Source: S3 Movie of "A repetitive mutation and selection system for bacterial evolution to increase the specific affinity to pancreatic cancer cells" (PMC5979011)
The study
The author mutates Escherichia coli and Bacillus subtilis with UV light over repeated rounds. After each round the bacteria are selected against binding to HPDE cells (immortalized human pancreatic ductal epithelial cells, the normal-cell model) and for binding to MIA PaCa-2 cells (a human pancreatic cancer line). Bacterial adhesion to the two cell types is then compared.

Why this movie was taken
B. subtilis can swim, so live movies were made of different pairings of bacteria and human cells. This one pairs the unmutated parent strain (wild type, 168C) with HPDE cells in culture. It is a single-panel differential interference contrast (DIC) movie in greyscale, with no fluorescence shown. Conditions are those of the adhesion assay, in which bacteria are added in conditioned medium, but filmed before any washing or fixation. It was recorded for 4 min and plays at 12x speed; 120 frames, so about 2 s apart by calculation. No clock or scale bar is visible in the frames seen.

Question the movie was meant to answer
How do wild-type B. subtilis and HPDE cells interact before washing: do bacteria attach, where, how often and for how long?

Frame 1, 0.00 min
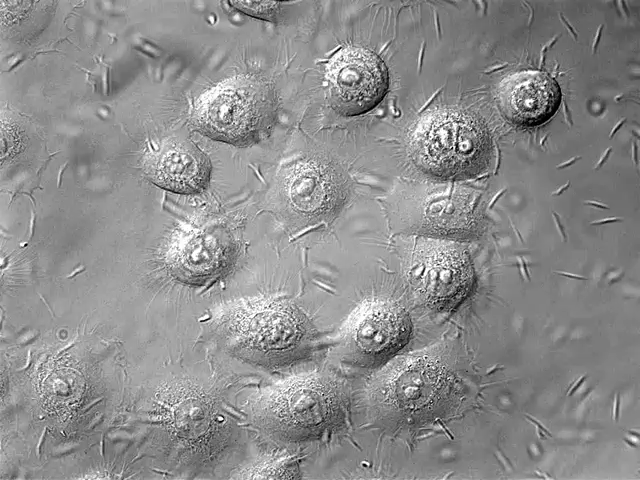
HPDE cells, immortalized human duct epithelium, share the dish here with wild-type *B. subtilis*, a soil bacterium not specialized for gripping human cells. From other work, its rods swim with flagella spread over the body, bundling them to run and unbundling them to tumble. Collisions with host cells should therefore be frequent, but staying put needs a bond, through wall polymers, surface proteins or flagella, strong enough to resist swimming and Brownian motion. Filming before washing can separate brief touches from lasting attachment and show which part of the cell holds the rod.

The HPDE cells form a loose cluster rather than a sealed sheet. Their bodies are domed, with intact nuclei, prominent nucleoli and granular cytoplasm, and many fine fibres radiate from their margins onto the substrate. These are probably filopodia or retraction fibres left as the edges drew in, and they widen the surface a bacterium can meet. Rods, some apparently paired or in short chains, lie at cell edges, among the fibres and over some cell bodies, but many also lie in focus on bare substrate, and blurred ones are at other depths. Proximity in one frame does not establish attachment or swimming; persistence across later frames will be the test.

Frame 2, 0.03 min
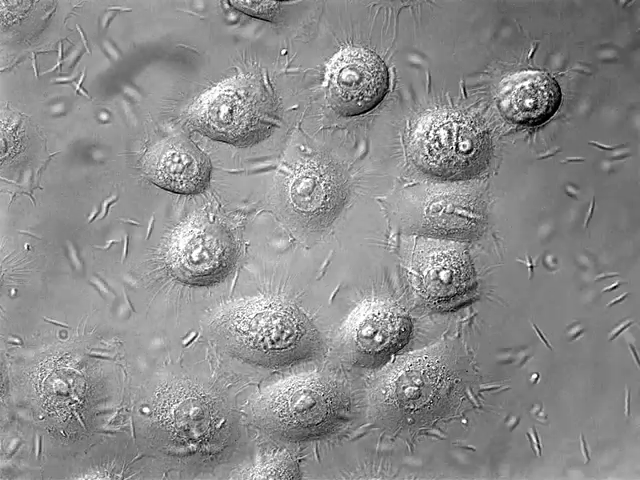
Wild-type *B. subtilis* is exchanging places around the HPDE cells within about 2 s, so most contacts in the first frame were passing encounters. The rods along the lower edge of the central cell, at the upper margin of its left-hand neighbour and between that neighbour and the cell below have gone. Others now lie over the flank of the uppermost cell in this group and in the gap beside the central cell.

The HPDE bodies and their fibres hold position, so the dish has not shifted. Brownian motion would carry a rod only about a micrometre in this time, so flagellar swimming is the likelier cause. Flow is not excluded, although a few round out-of-focus bodies stayed put. Individual rods cannot be followed across this gap, so an occupied site may have a new visitor. Any bonds formed at the vacated sites were evidently too weak or too few to hold the rods. Longer-lasting attachment elsewhere remains untested.

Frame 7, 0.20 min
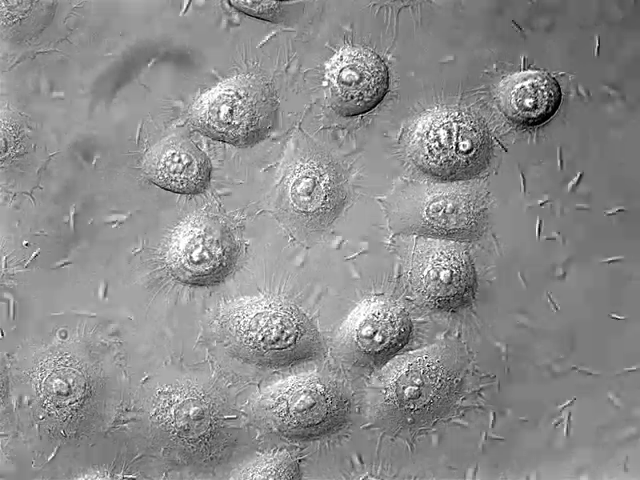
Wild-type *B. subtilis* keeps visiting the HPDE cells, and a few rods now begin to stay. Over these 10 s, the rods over the flank of the uppermost left-hand cell, across the flat cell in the right-hand column and along the lower edge of the cell beneath it have all left, mostly within one or two sampling intervals. The cell bodies look barer by the end, but the recording is also losing fine detail, so faint rods may be hidden.

The clearest exception lies at the outer tips of the fibre fan of a cell cut by the left border. A short profile there, probably a rod held by one end, has kept its place in every sample since 0.00 min while its tilt changes. It could be anchored to a fibre tip or to the glass. At the right fringe of the second bottom-row cell, another rod has held nearly the same position and angle since about 0.10 min.

On the isolated rounded cell, a rod stands end-on at the upper margin where others met it at different angles in the two previous samples, so a pivoting rod or successive visitors fit equally well.

On open substrate, rods change places and point in many directions, favouring independent swimming over a common current. The HPDE bodies, nuclei and fibres show no visible response.

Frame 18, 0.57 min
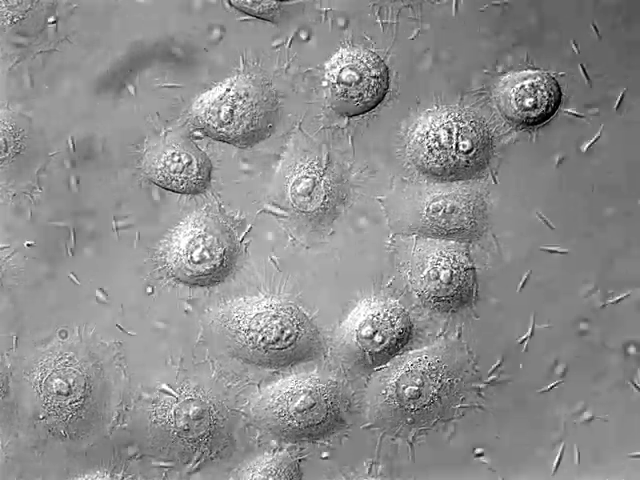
Wild-type *B. subtilis* mostly makes brief contacts with the HPDE cells, but some last for several samples before ending. The rod standing at the upper margin of the isolated rounded cell has gone by 0.30 min, and the one at the right fringe of the second bottom-row cell left just after 0.20 min, so any hold there was reversible within seconds.

A longer contact forms at the right margin of the uppermost right-column cell. One rod keeps its inner pole beside the cell's short fibres from 0.20 to 0.37 min, roughly 10 s, swinging slightly, and is gone by 0.40 min. Another lies just below that place from 0.47 to 0.54 min and also leaves. Reuse of one small region suggests that this fringe favours capture, although poor image updating before about 0.37 min makes the first duration approximate.

The probable tethered rod at the fibre tips of the left-border cell stays in place throughout. Being able to hold for over half a minute, it shows that a swimmer can be kept near a cell, even though most are not.

At the end, rods lie at the left flank of the central cell, the edge of its lower-left neighbour, over a flat cell in the bottom row and among the fibres of the lower-right cell. HPDE shape and fibres show no clear response.

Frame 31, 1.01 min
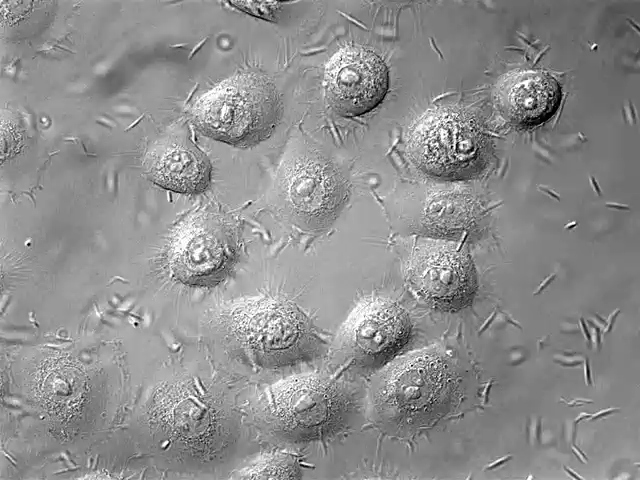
Wild-type *B. subtilis* now holds on at a few HPDE margins for longer than a passing touch, while most contacts still turn over fast. At the right margin of the cell to the lower left of the central cell, a rod stands in one place from 0.57 to 0.67 min, then leaves. At the upper left margin of the uppermost central cell, a rod seen end-on keeps its place from 0.64 to 0.84 min, about 12 s, and is gone by 0.87 min while other rods come and go around it. Both ended, so these holds were reversible.

A second probable tether begins at 0.91 min in the gap between the central cell and its lower-left neighbour: a short rod stays beside the thin fibres there, changing its tilt between samples. The first one, at the fibre tips of the left-border cell, is still in place after a minute.

At the boundary between the flat cell and the cell below it, a rod occupies nearly the same site from 0.91 min to the end, about 6 s; its lower end stays almost fixed while its upper end has just swung sideways. A rod held by one pole would do this, though a jammed swimmer is possible.

The field looks more crowded at 1.01 min, but static cell texture sharpens at the same instant, so this cannot be read as a wave of arrivals. HPDE cells show no clear shape response.

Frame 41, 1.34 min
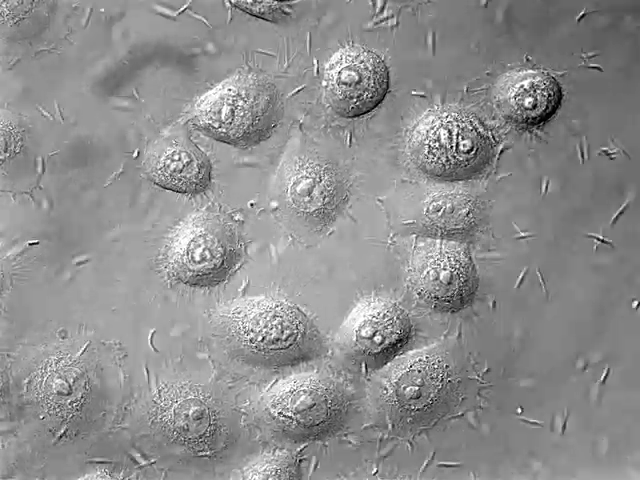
Wild-type *B. subtilis* releases from most HPDE margins as readily as it reaches them, but two rods remain held beside fibres. The pivoting bacterium at the boundary between the flat cell and the cell below it left by 1.08 min, after about 8 s in all. Other rods later lay along that boundary and at its right end, each for no more than a few seconds.

The right margin of the uppermost right-column cell catches a rod again: one stays there from 1.21 to 1.31 min with its inner end against the fringe, changing angle, and has left that position by the end. This is where rods were held near 0.20–0.37 and close to 0.47–0.54 min, so the fringe may offer fibres that catch a pole.

Over the second cell of the bottom row, the rod across its nucleus left early, another crossed there late in the interval, and it too had gone by the end. Here repeated visits separated by vacancies indicate collisions or very weak bonds.

By contrast, the probable tethers at the left-border cell's fibre tips and in the gap beside the central cell hold position throughout, now for about 80 s and 26 s. They turn end-on or sideways between samples, as a rod anchored at one end could, driven by its flagella or by thermal motion. HPDE nuclei, margins and fibres show no clear response.

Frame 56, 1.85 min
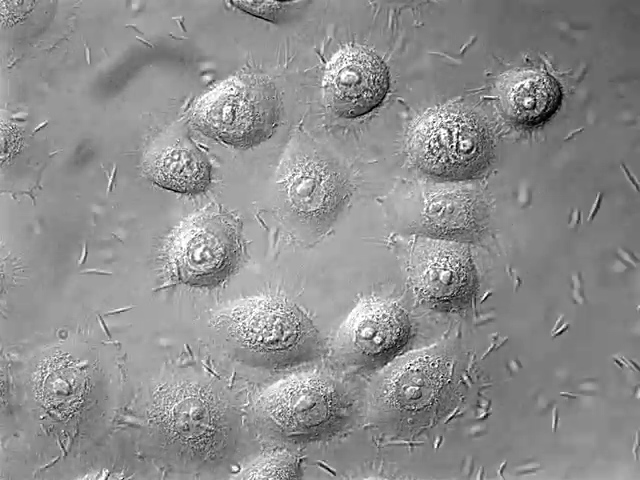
Wild-type *B. subtilis* loses its two longest-held rods in this interval, showing that even holds of tens of seconds near HPDE fibres are reversible. The rod in the gap between the central cell and its lower-left neighbour stays until 1.55 min, about 40 s after it appeared, and is gone by 1.58 min. The one at the fibre tips of the left-border cell stays until 1.75 min, so it held for at least 105 s; at 1.78 min a rod lies a short distance away and then the place is empty. Departure after so long suggests release or a broken anchor, though neither can be seen, and an anchor on the glass beside the fibres is as possible as one on a fibre.

Elsewhere the fibres do not retain rods. Around the lower-right cell, bacteria among the outer fibres come and go within a few seconds, and at about 1.68 min that fringe is nearly bare apart from its own short spikes. By the end several rods lie there together, mostly new arrivals. Two parallel rods cross the neighbouring cell to its left near 1.61 min and are gone within about 4 s. Late visitors at the lower-left edge of the cell to the lower left of the central cell are too recent to judge.

Fibres probably raise the chance of encounter, while lasting capture is rare. The HPDE cells show no visible response.

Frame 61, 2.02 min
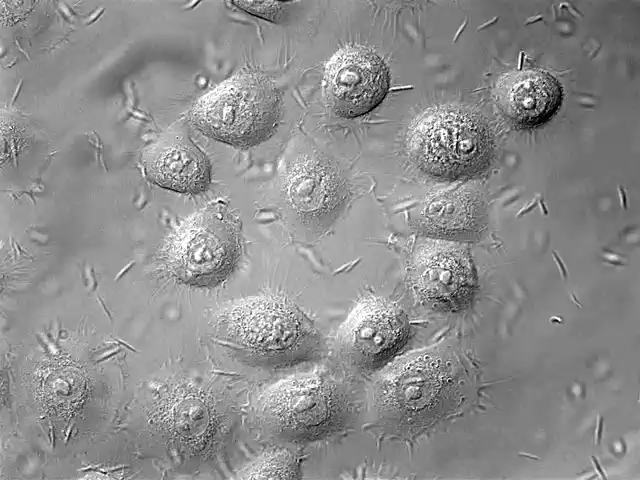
Wild-type *B. subtilis* is still visiting rather than colonizing the HPDE cells. The burst among the lower-right cell's fibres has largely dispersed, leaving mainly the cell's own spikes, and the late visitors at the lower-left edge of the cell to the lower left of the central cell are gone. Around the isolated rounded cell, rods appear at the left, lower-right and upper margins in turn, each for about one sampling interval.

One contact lasts longer. At the upper fringe of that cell to the lower left of the central cell, a rod lies at the same place and angle from 1.92 to 1.98 min and has tilted by the end, about 6 s in all. Keeping both place and angle favours one rod held at the fringe, probably by a fibre, over successive visitors.

Two rods have just met the isolated cell and the uppermost central cell end-on, as expected of swimmers running into a domed flank; they are too recent to call attached. The HPDE cells show no clear response.

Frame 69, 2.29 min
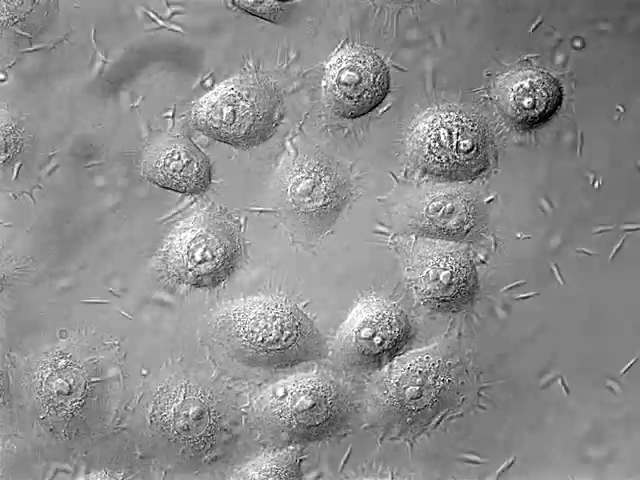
Wild-type *B. subtilis* keeps leaving the HPDE margins after seconds, which supports reversible, weak holding. The rod held at the upper fringe of the cell to the lower left of the central cell is gone by 2.05 min, so the contact followed since 1.92 min lasted about 8 s at most. The end-on rod at the flank of the uppermost central cell is gone by 2.12 min.

The isolated rounded cell shows why vacancies matter. The upright rod seen on its upper margin at 2.02 min is absent at 2.05 min, when a rod instead meets the lower right flank end-on, and that too is gone by 2.08 min. A rod stands on the upper margin again at 2.12 min and has left by 2.15 min. The same place was therefore visited twice rather than held, as swimmers running repeatedly into a dome, or into the same fibres, would do.

In the gap above the cell to the lower left of the central cell, an upright rod keeps its place from 2.15 to 2.18 min, then leaves; two parallel rods lie there at the end. Facing cell edges and fibres probably slow swimmers briefly, though a short-lived polar bond is possible. The HPDE cells show no clear response.

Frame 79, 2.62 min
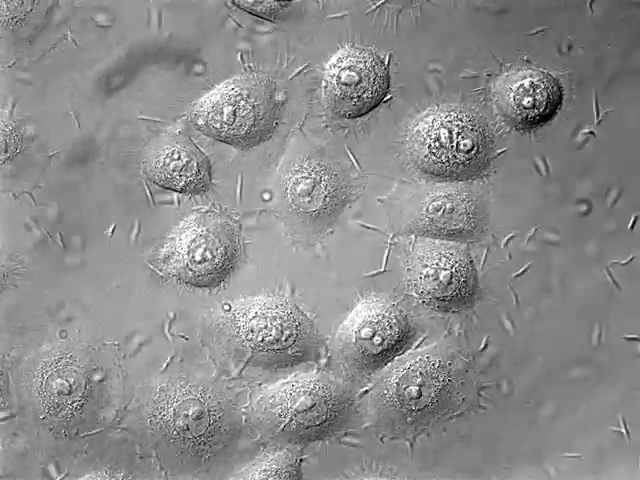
Wild-type *B. subtilis* makes its longest hold at an HPDE cell body margin seen so far, amid many contacts that end at once. On the cell cut by the lower border, below the leftmost bottom cell, a rod stands with one end at the margin from 2.35 to 2.59 min, about 14 s, at almost the same angle, and is gone by the end. Another rod crosses beside it without joining or displacing it. Such a steady rod was probably bound or wedged by its pole, and its departure shows the hold was reversible.

Most contacts are far shorter. Several rods lie over the nucleus of the second bottom-row cell at 2.35 min and have dispersed by 2.39 min, within about 2 s. Being close together evidently does not help them hold, although rods swimming just above the cell would look similar.

The cell to the lower left of the central cell shows repeat visiting: a rod at its lower-left edge at 2.39 min is gone by 2.45 min, and another lies there at the end. Rods along this edge make the outline look pointed, so that is not evidence of a cell response.

The angled rods beside the third cell of the right-hand column, possibly a short chain, and the rod crossing the third bottom-row cell are too recent to judge.

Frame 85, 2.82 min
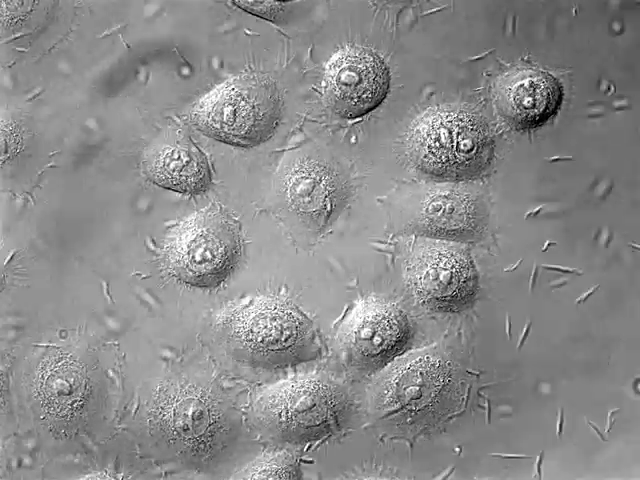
Wild-type *B. subtilis* again leaves each HPDE contact it makes. The angled rods beside the third right-column cell are gone by 2.66 min, within about 2 s, as is the rod crossing the third bottom-row cell. Rods over the upper left of that right-column cell around 2.76 min have also left by 2.79 min. The longest hold is at the lower right flank of the uppermost central cell, where a rod present since 2.59 min keeps its place and angle to 2.69 min and is gone by 2.72 min. The rounded outline of the cell to the lower left of the central cell supports the earlier reading that its point was made by visiting rods.

The lower-right cell shows the usual contrast best: its spikes stay anchored while bacteria among them are repeatedly replaced. Bent rods, possibly short chains, reach its lower fringe at 2.69 min and have mostly gone by 2.72 min; others now line its right margin and one crosses below its nucleus, too recently to judge. A longer chain could touch more sites at once, but its flagella probably also pull harder. The open substrate turns over just as quickly, so the cells retain only the occasional rod, for seconds, and they show no clear response.

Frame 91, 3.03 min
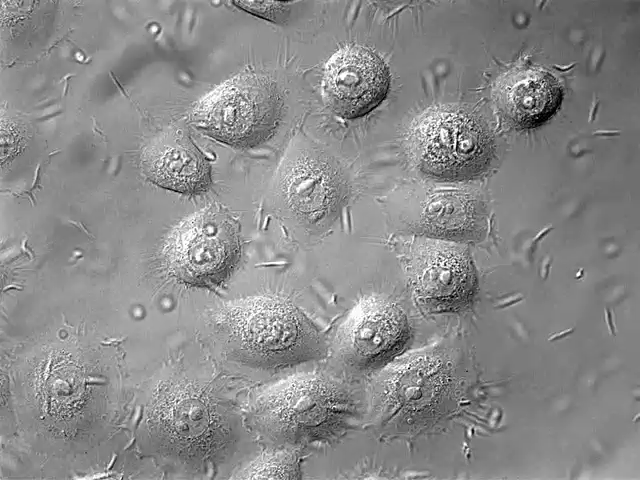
Wild-type *B. subtilis* still meets the HPDE cells at many sites without settling. The rods along the right margin of the lower-right cell have mostly left by 2.92 min, and a new cluster lies at that fringe at the end. The rod crossing the second bottom-row cell beside its nucleus at 2.96 min has gone by 2.99 min. Even directly over the cell body, then, contact can end within about 2 s.

The cell to the lower left of the central cell is visited repeatedly along its lower right margin, at 2.89, 2.99 and 3.03 min, but that edge looks clear at 2.92 min. This fits repeated encounters better than one lasting bond. A round profile now lies over the same cell, with similar ones over open substrate. These are probably rods seen end-on or above focus, so this one need not be touching the membrane.

The rods beside the flat cell's edges and over the leftmost bottom cell are too recent to judge. HPDE shape and fibres show no clear response.

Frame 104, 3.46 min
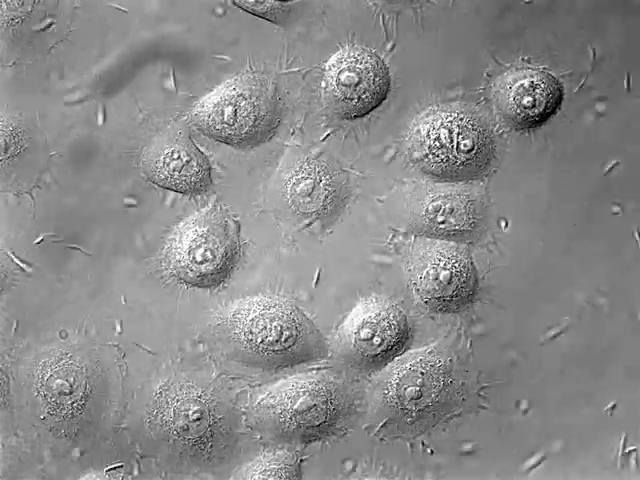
Wild-type *B. subtilis* leaves the HPDE cells again, so the contacts left open at 3.03 min did not become attachments. Both rods over the leftmost bottom cell are gone by 3.09 min, and the cluster at the lower-right cell's fringe has largely dispersed by then, leaving mainly its own spikes by the end. The round profile over the cell to the lower left of the central cell has also left, as expected of a swimmer rather than a bound rod.

That cell's lower-left fringe is the place to watch. Rods lie near the same spot in each sample from 3.16 to 3.26 min, at changing angles, so one rod held by a pole or caught in fibres could have stayed about 6 s, although successive visitors fit equally well. The spot is empty at 3.29 min, another rod lies there at 3.33 min, and it has left by 3.36 min. Either way each hold was reversible.

By the end few rods touch any cell, although bacteria still move across open substrate. More than three minutes of encounters have produced no visible build-up, and HPDE margins and fibres show no clear response.

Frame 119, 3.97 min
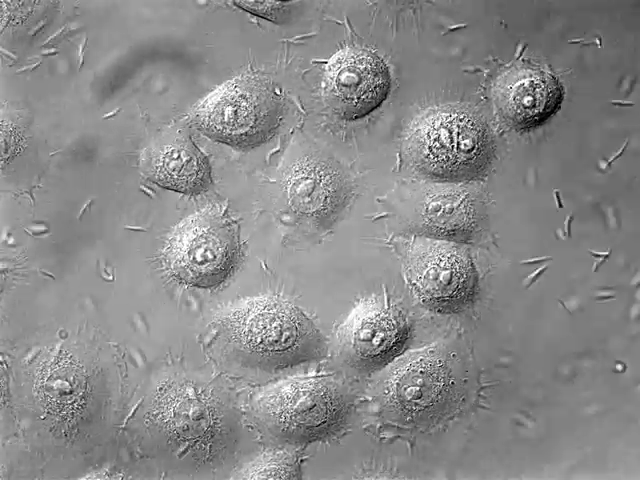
Wild-type *B. subtilis* ends the movie as it began, touching the HPDE cells often but not building up on them. A round profile over the central cell's left-hand neighbour at 3.56 min, probably a rod seen end-on, has gone by 3.63 min. A rod at that cell's left edge at 3.70 min and another along its lower margin at 3.80 min have each left by the next view, so one cell met several visitors and kept none.

The uppermost central cell holds a rod a little longer: it stands end-on at the upper left flank from 3.73 to 3.80 min, is gone by 3.83 min, and is replaced there by another from 3.93 min, which has already changed its angle. Rods were caught at this margin earlier too. A rod also meets the isolated cell's upper margin, too late to judge.

Across four minutes, contacts occurred at edges, fibres and apparently over cell bodies, usually for seconds and on cell margins for up to about 14 s; only two rods, beside fibres, stayed for about 40 s and at least 105 s, and both left. Weak, reversible bonds, trapping by fibres or simple collisions fit best. Washing would probably remove most rods, though rare firm binding cannot be excluded. HPDE cells show no clear response.

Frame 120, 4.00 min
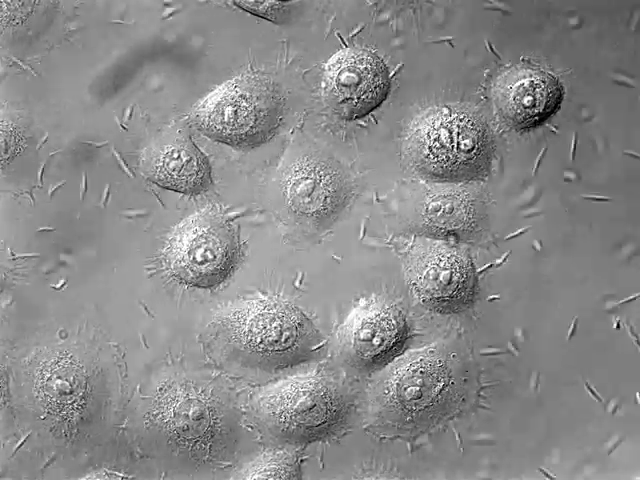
Wild-type *B. subtilis* exchanges places around the HPDE cells once more in this final 2 s, which settles the two contacts left open at 3.97 min. The rod at the left flank of the uppermost central cell is gone, while others now meet its top and right side. The upright rod on the isolated cell's upper margin has also left its position. Neither contact was lasting adhesion.

The third right-column cell is now touched at its right margin by two rods joined end to end at an angle, probably sister cells still linked after division. Only one pole reaches the cell, so a small area could be bearing the pull of both rods' flagella. A compact profile at this cell's boundary with the flat cell is probably a rod seen end-on. Both arrived too late to test.

Rods on open substrate have been replaced just as quickly, while the lower-right cell's spikes stay anchored. This supports swimming encounters with little retention, and the HPDE cells show no clear response.

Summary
Wild-type *B. subtilis* swims among loosely clustered HPDE cells, meets them often and usually leaves within seconds. At 0.00 min rods lie at cell edges, among the fine fibres, over cell bodies and on open substrate; about 2 s later many sites are vacated while HPDE bodies and fibres stay put. Flagellar swimming is the likeliest cause, although flow is not strictly excluded.

A few rods are held longer. One at the fibre tips of the left-border cell keeps its place from 0.00 to 1.75 min, and one in the gap between the central cell and its lower-left neighbour from 0.91 to 1.55 min, both changing tilt as if anchored at one end. On cell margins, rods stay about 12 s at 0.64–0.84 min and about 14 s at 2.35–2.59 min, with shorter holds near 0.20–0.37, 0.91–1.04, 1.21–1.31 and 1.92–2.02 min. All of these ended. At 4.00 min no build-up remains, and HPDE cells show no clear response. Any bonds were probably weak, few or restricted to fibres.

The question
The movie answers partly. Contact is frequent and occurs at margins, among fibres and apparently over cell bodies (0.00, 1.01, 2.02, 3.03 min). Most visits last one or a few 2 s samples; holds of 10–14 s on margins are uncommon, and only two rods, beside fibres, stayed for about 40 s and at least 105 s. Whether those two were anchored to HPDE fibres or to the glass cannot be told. Vacated sites just after 0.00 min, loss of the nuclear cluster between 2.35 and 2.39 min, and lost flank and margin contacts between 3.97 and 4.00 min show turnover most clearly. No permanent attachment was established. Swimming rods cannot be tracked between frames, height above the membrane is uncertain, and contacts under 2 s are missed, so exact rates and dwell times remain unknown. Apparent changes in swimmer number are unreliable, because image detail falls over the first 20 s and jumps at 1.01, 2.02 and 3.03 min. Cancer-cell selectivity is not tested here.

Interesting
1. Rods often meet domed HPDE cells by one pole, as at 2.02 and 4.00 min, and several longer holds look polar (0.20–0.37, 2.35–2.59 min). This could reflect head-on swimming, fibre capture or weak polar adhesion. The orientation is clear, the cause uncertain. High-speed tracking of wild-type, flagellum-less and paralysed-flagellum strains, on live cells and on inert domes, would separate these.

2. The two longest-held rods sit beside fibres, not on cell bodies, and turn between samples. A flagellum or pole could be stuck to a fibre tip or to the glass. I am confident that they stay, and unsure what holds them. In other work, *B. subtilis* flagella act as mechanosensors, and blocking their rotation raises DegS–DegU signalling (PMC3963450), so a stuck flagellum might matter to the bacterium. Labelled flagella and membrane, imaged fast, with cell-free glass as control, would test this.

3. Some rods appear joined end to end, as at 4.00 min. In other work, *B. subtilis* can switch between chained, sessile cells and separated, motile ones (PMC13277317). Linked cells might touch more sites or pull harder on them. I am moderately sure they are linked, and guessing about the effect. A membrane dye and a flagellin-promoter reporter, with dwell time sorted by chain length, would test this.

